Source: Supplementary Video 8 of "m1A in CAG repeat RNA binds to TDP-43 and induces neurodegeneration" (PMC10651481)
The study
The authors examine N1-methyladenosine (m1A) in CAG repeat RNA, and test whether it affects the RNA-binding protein TDP-43, in cells, in animals and with purified components.

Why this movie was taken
It is one of four photobleaching (FRAP) movies (Videos 5–8) of droplets formed in vitro by recombinant TDP-43–eGFP, without RNA or with synthetic (CAG)7 RNA containing 0, 1 or 3 m1A. There are no cells. Green is the eGFP on TDP-43. Droplets were induced in buffer with 10% dextran as crowding agent and imaged on a coverslip by confocal microscopy; a circular region in a droplet is bleached with a 488-nm laser. Single panel. The four movies share one caption; from their order this is probably the 3 m1A RNA condition, but no label confirms it. No clock or scale bar is visible in the frames supplied; frame interval and scale are not stated for this movie.

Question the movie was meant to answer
Does green signal return to the bleached region of a droplet, and if so, how fast and how fully?

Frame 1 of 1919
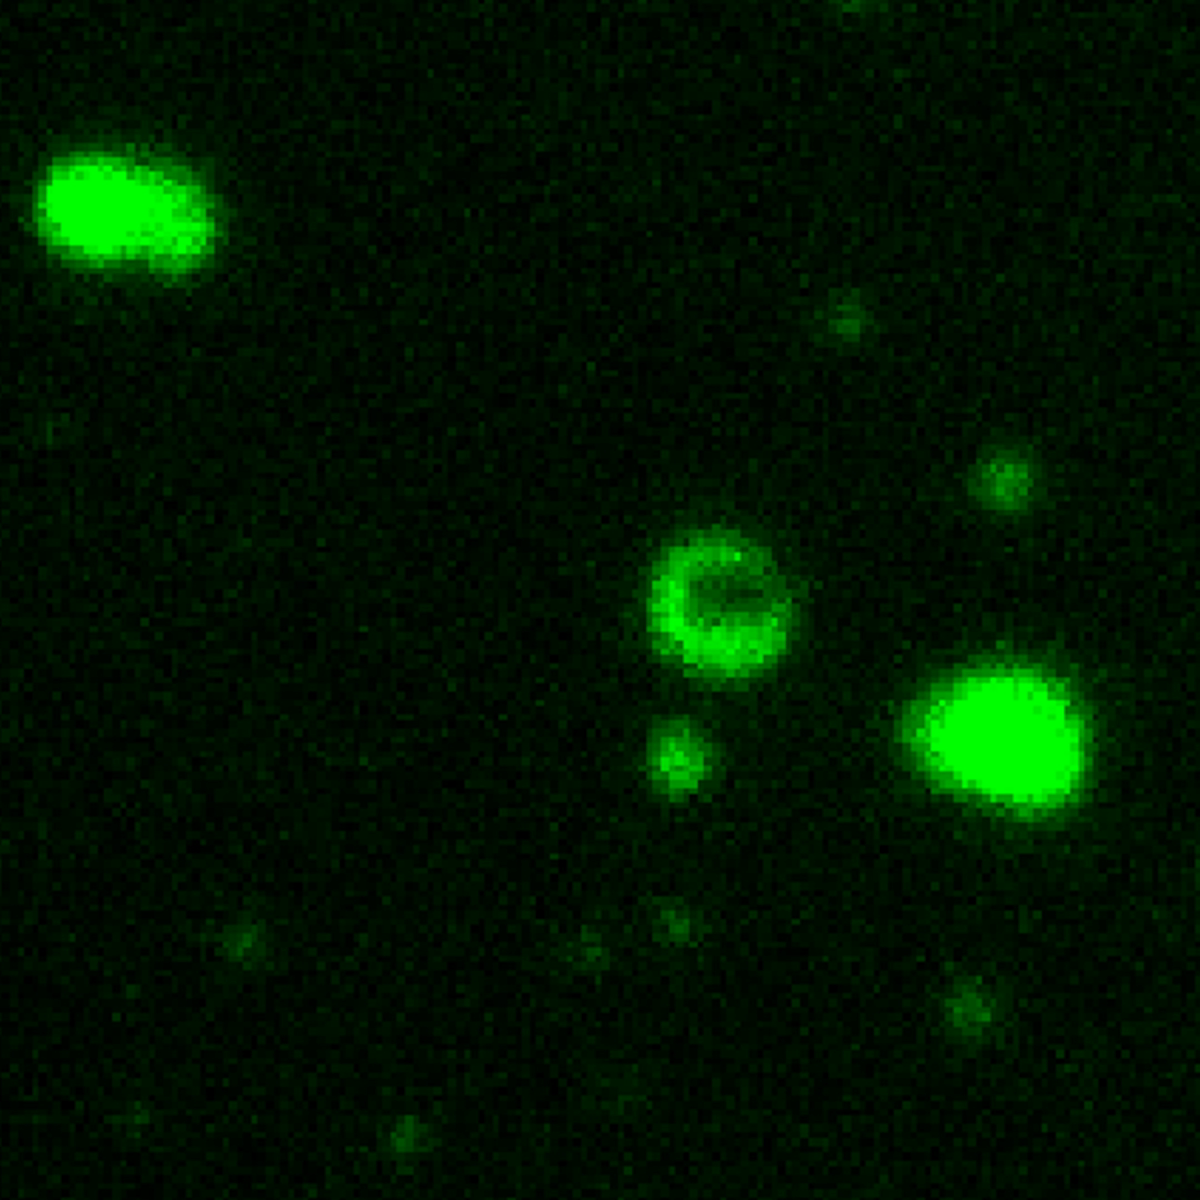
TDP-43–eGFP molecules, with no cell around them, have condensed out of crowded buffer into protein-rich droplets, leaving a dim dilute phase between. TDP-43 binds RNA through two RRM domains. In other work its disordered C-terminal domain makes most of the weak, multivalent contacts that drive condensation, and chains of its N-terminal domain add to them [PMC5830921]. If those contacts break and reform quickly, molecules swap places and the droplet behaves as a liquid; if they last, it stiffens toward a gel. RNA can shift that balance, and here it is probably the triply m1A-modified CAG repeat, though no label confirms this.

Bleaching destroys eGFP fluorescence but leaves the protein in place, so signal returns only as unbleached TDP-43 moves in from the rest of the droplet or from solution. The central droplet is probably already bleached: its interior is dark, at about a third of the brightness of the thick side of its rim, off-centre and open toward the other side. That surviving contrast means TDP-43 has not yet remixed across the droplet. No pre-bleach frame excludes a protein-poor vacuole, but it is less likely: no other large droplet here is hollow, and each of the three sister movies also opens with one partly dark droplet. The two largest neighbours are not round, and one has two lobes, suggesting droplets that touched without fully relaxing into a sphere, perhaps because they are viscous or partly gelled.

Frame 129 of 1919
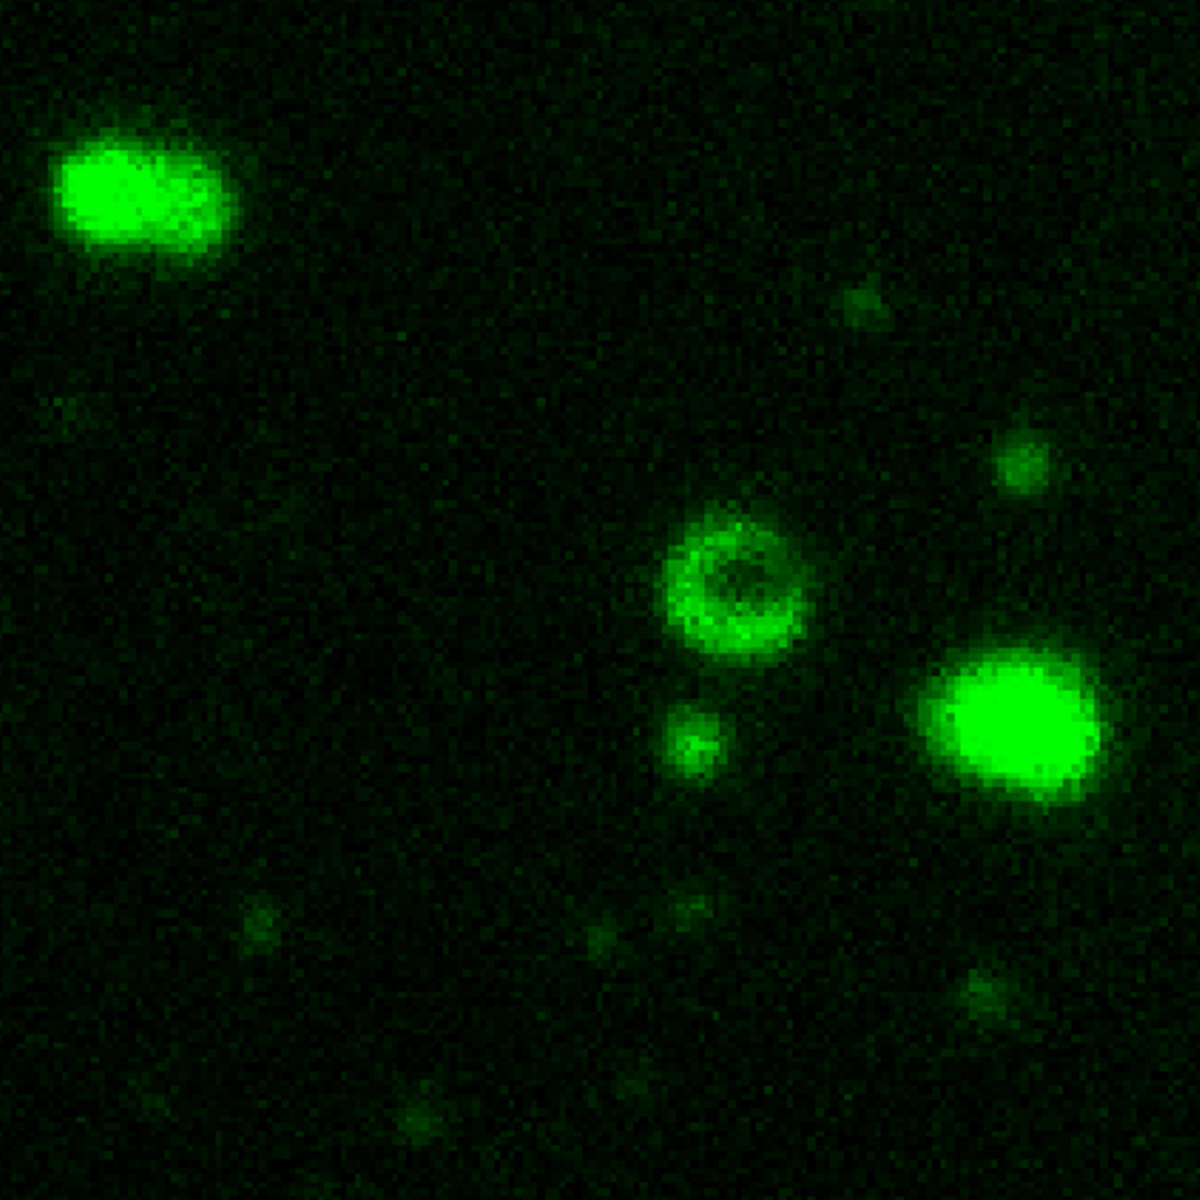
TDP-43 in the central droplet still shows no clear remixing: the interior stays dark within its fluorescent rim, and the darkest part has neither filled nor spread enough to stand out from noise. Either the unbleached molecules around it are exchanging places slowly, as expected if TDP-43–TDP-43 or TDP-43–RNA contacts are long-lived, or too little time has passed, since only about 7% of the movie has run and the frame interval is unknown. A protein-poor vacuole would also persist like this.

The rim and several small droplets look slightly dimmer, probably from imaging bleaching or a small focus change, which could mask a weak return of signal. The two-lobed droplet has not rounded up, and its lobes are if anything more distinct, so surface tension is not visibly driving fusion. That fits a viscous or gel-like interior, although adhesion to the coverslip could also pin its shape. The droplets keep their spacing as they shift together, so this is drift and they are probably resting on the glass.

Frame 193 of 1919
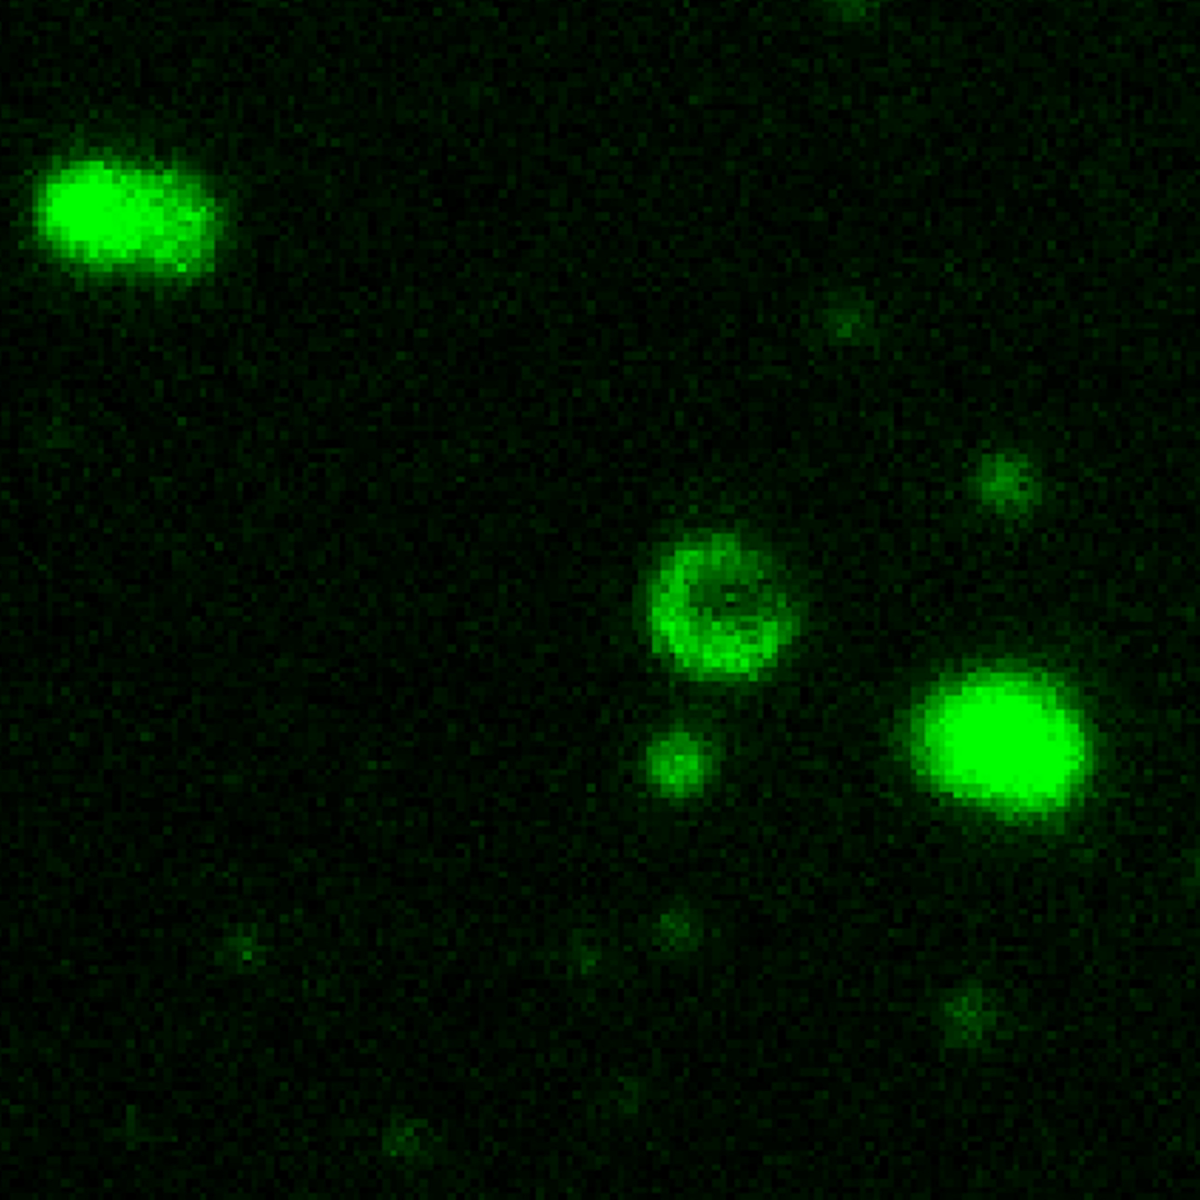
TDP-43 in the central droplet still has not visibly remixed. The dark area keeps its off-centre position and still opens toward the same side, and the few brighter specks inside it are no larger than noise.

That lopsided pattern is informative. Signal could return by unbleached TDP-43 diffusing in from the bright rim, or by molecules entering from solution across the weak side of the rim. Neither route has clearly refilled the area, so both internal mixing and exchange with the dilute phase look slow on this timescale, although the dilute phase is so dim that it can supply little fluorescent protein. The droplet also has not visibly rotated, which fits contact with the glass. A stable vacuole remains possible.

The two-lobed droplet is still elongated, but the notch between its lobes is now less distinct, so the earlier hint of sharper lobes was probably noise or focus. With about 10% of the movie elapsed, slow recovery cannot yet be told from none.

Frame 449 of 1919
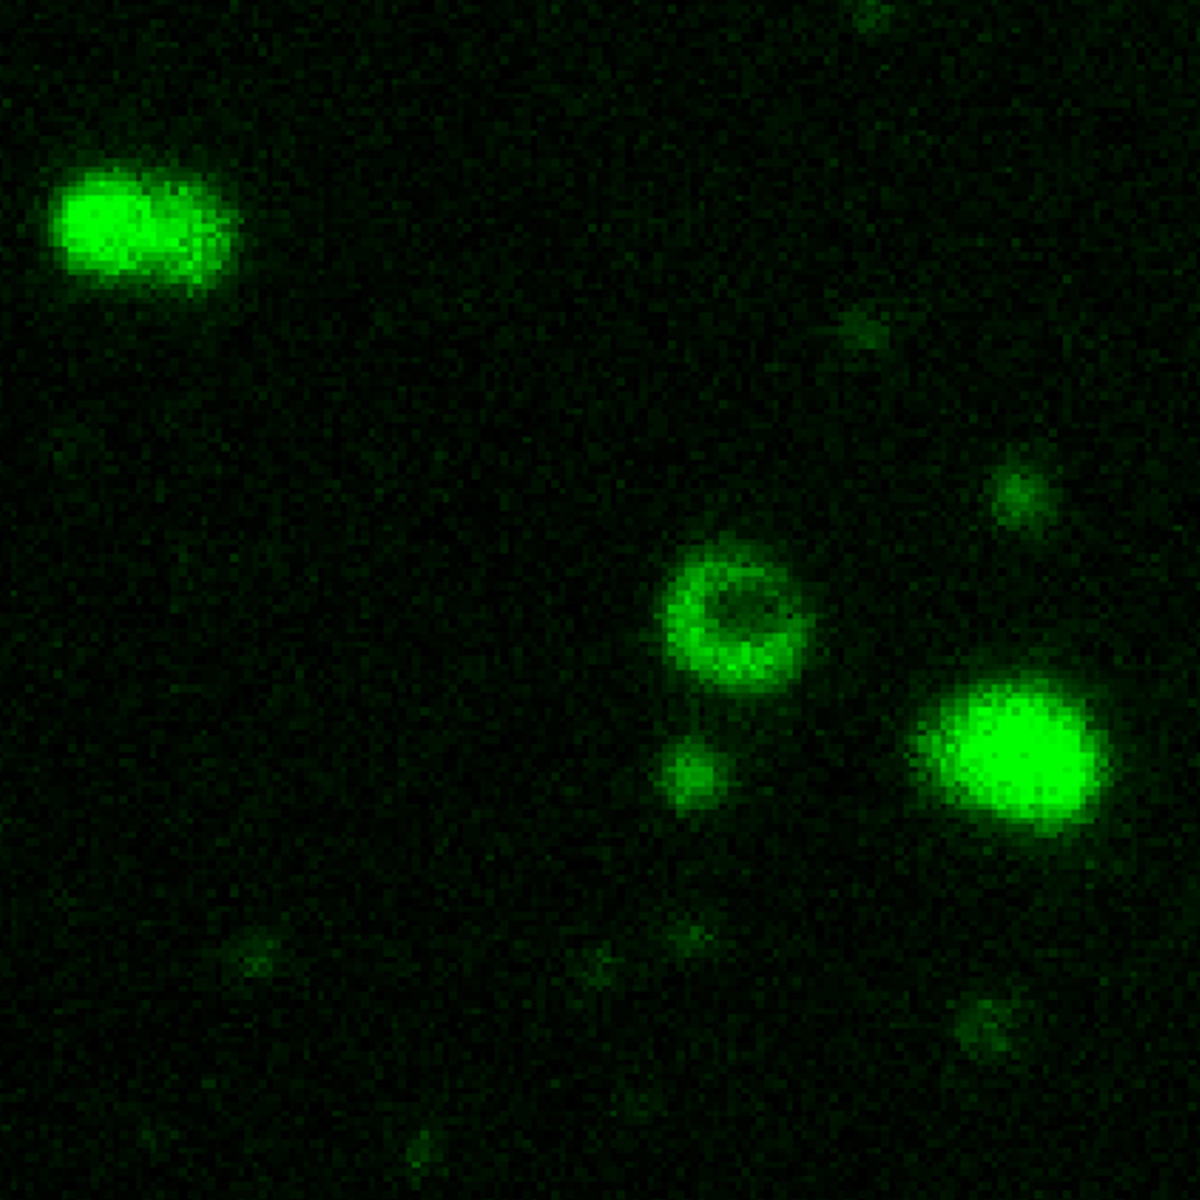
TDP-43 in the central droplet is still unmixed. The core remains at about a third of the brightness of the thick side of the rim, unchanged over this interval, and it is still off-centre and open toward the same side. That weak side looked brighter and more closed for a while in the middle of the interval, but by its end the gap is back, so this is not lasting entry of fluorescent protein. If the droplet was bleached, most TDP-43 is probably held by long-lived contacts.

Unbleached droplets have dimmed too: the small droplet beside the central one has lost nearly a fifth of its signal, and the dilute phase is also slightly darker. Imaging bleaching or a drift in focus could do this, and the movie so far does not separate them. Either could hide a weak return of signal, so the core has to be judged against its surroundings; measured that way it has not gained.

The two-lobed droplet remains elongated, about 1.6 times as long as wide. One lobe is dimmer than the other, and the difference has become easier to see as the brighter lobe falls out of saturation. It could mean that TDP-43 exchanges slowly across the junction, or simply that this lobe is thinner or sits outside the focal plane.

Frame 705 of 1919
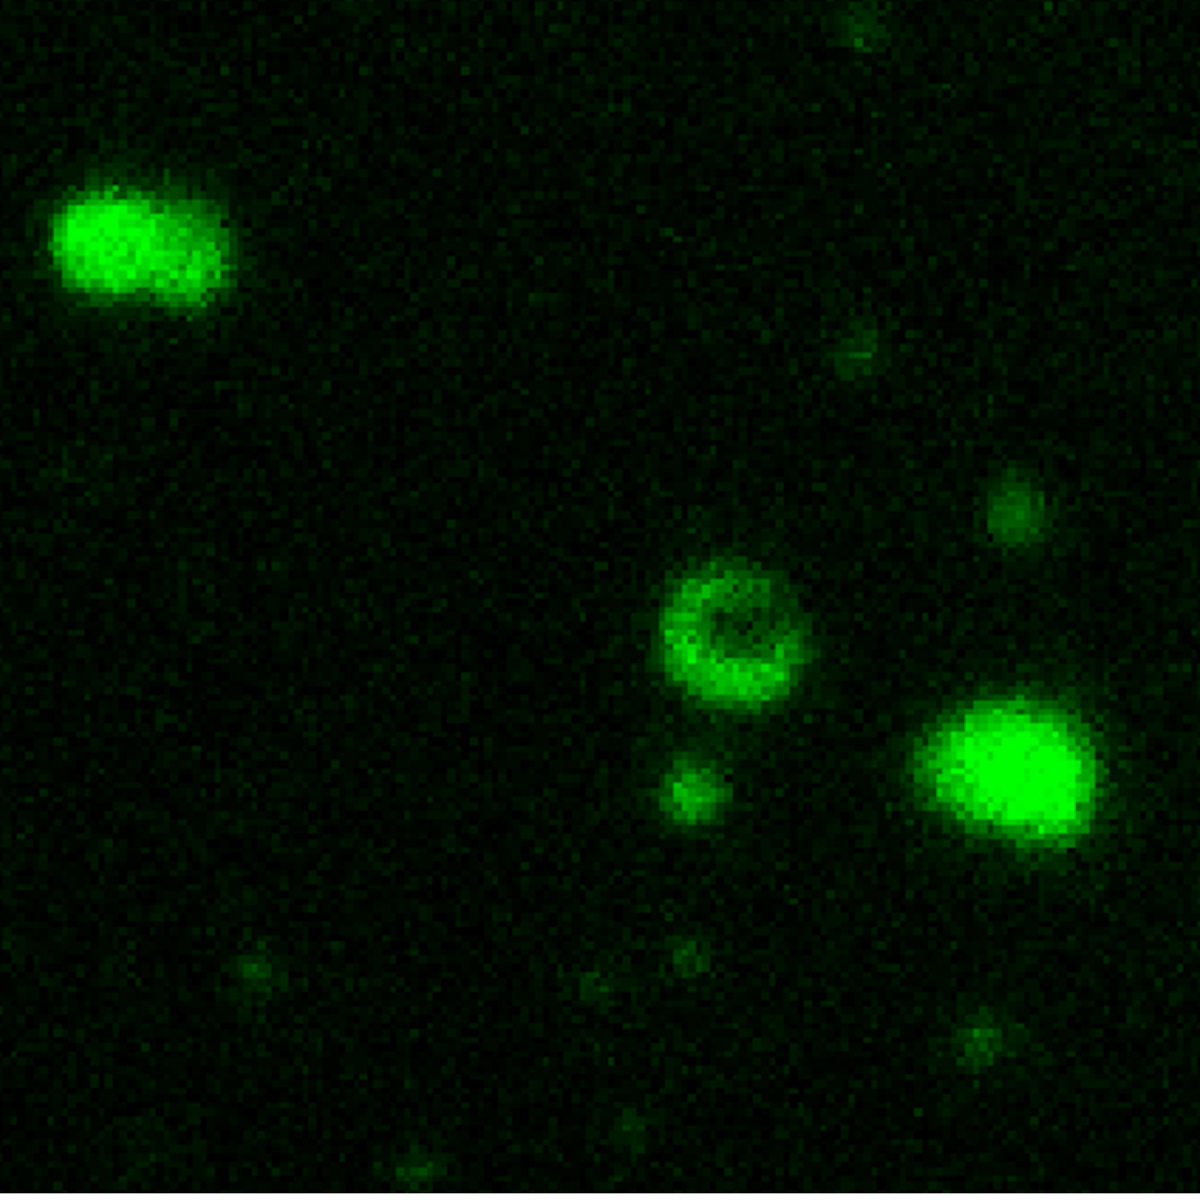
TDP-43 in the central droplet remains unmixed more than a third of the way through the movie. The dark core keeps its off-centre position and still has just under a third of the brightness of the thick side of the rim, and the weak side of the rim stays faint. Neither core nor rim has gained on the other over this interval. Unbleached molecules are therefore not detectably creeping inward, although a gain of a few percent would be lost in the noise.

The small unbleached droplets reached their dimmest around the middle of the interval and have stopped fading, so loss of signal from imaging is not what keeps the core dark. If this is a bleached spot, a largely long-lived network of contacts would fit; a stable protein-poor vacuole would also look like this.

The two-lobed droplet has not rounded up. Its lobes still differ in brightness by about a fifth, so there is no sign that TDP-43 is evening out between them.

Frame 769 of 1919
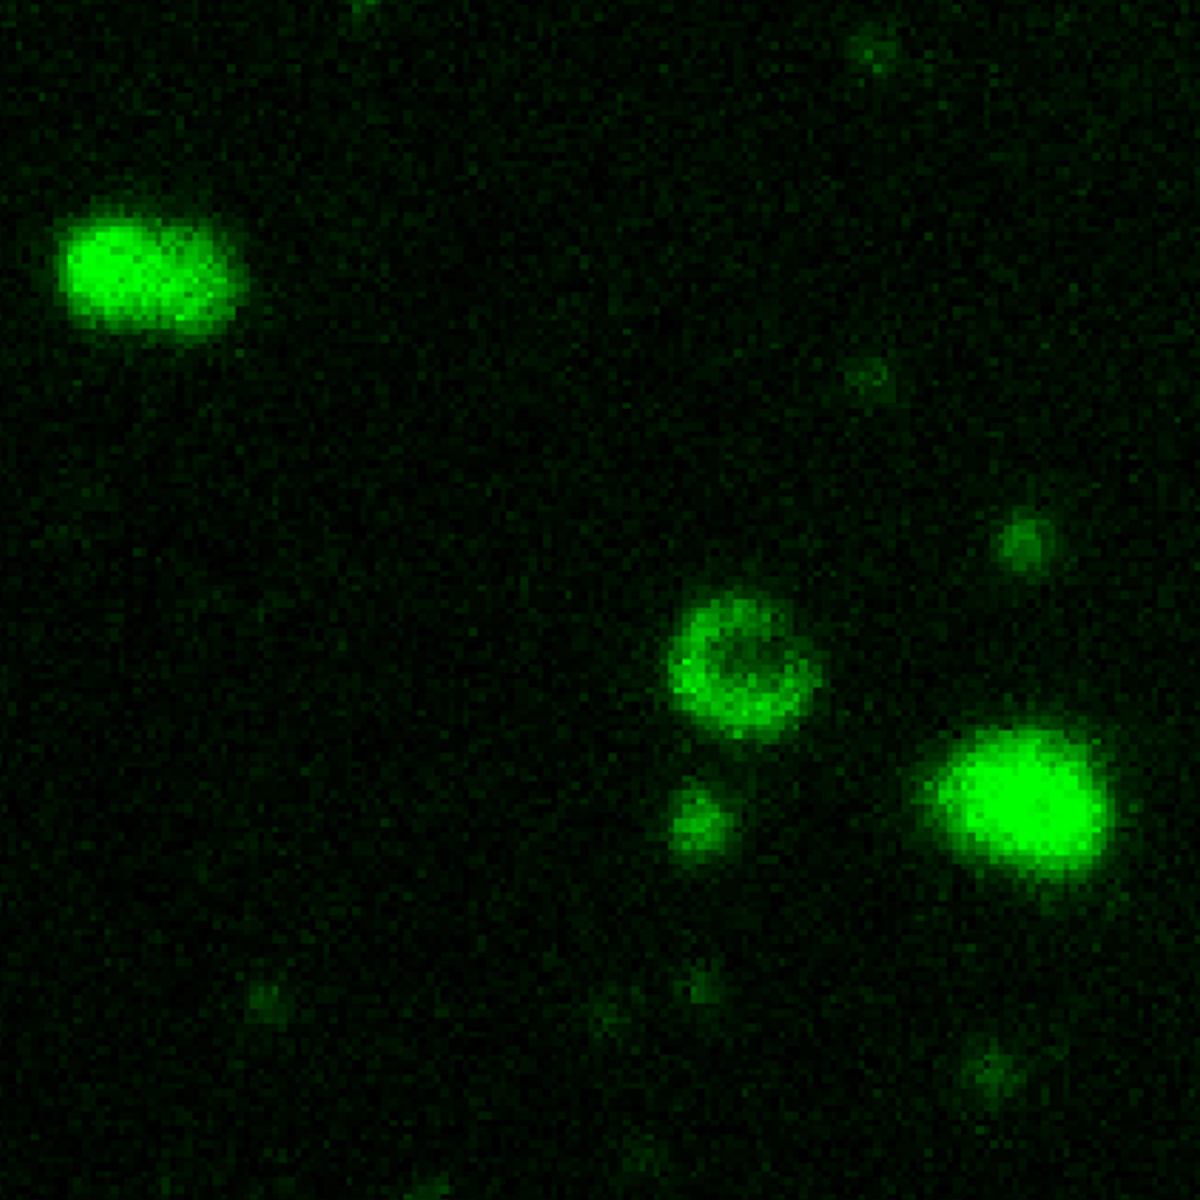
TDP-43 in the central droplet still holds the bleach pattern at about 40% of the movie. The core is dark, off-centre and open toward the same side, where the rim is fainter than in any earlier image. The core's slight gain against the thick side of the rim, from about 30% to 33% of its brightness, is no larger than the noise of one exposure, so it is not evidence of a trickle of unbleached TDP-43. If this is a bleached spot, the persistent asymmetry means that molecules have not redistributed even around the rim, so long-lived contacts probably hold most of the protein in place. A protein-poor vacuole would still look similar.

The two lobes of the fused-looking droplet keep the same difference in brightness, which gives no sign of exchange between them. That droplet has not rounded up, and all the droplets have shifted together, so the movement is drift of the field, not droplet motion.

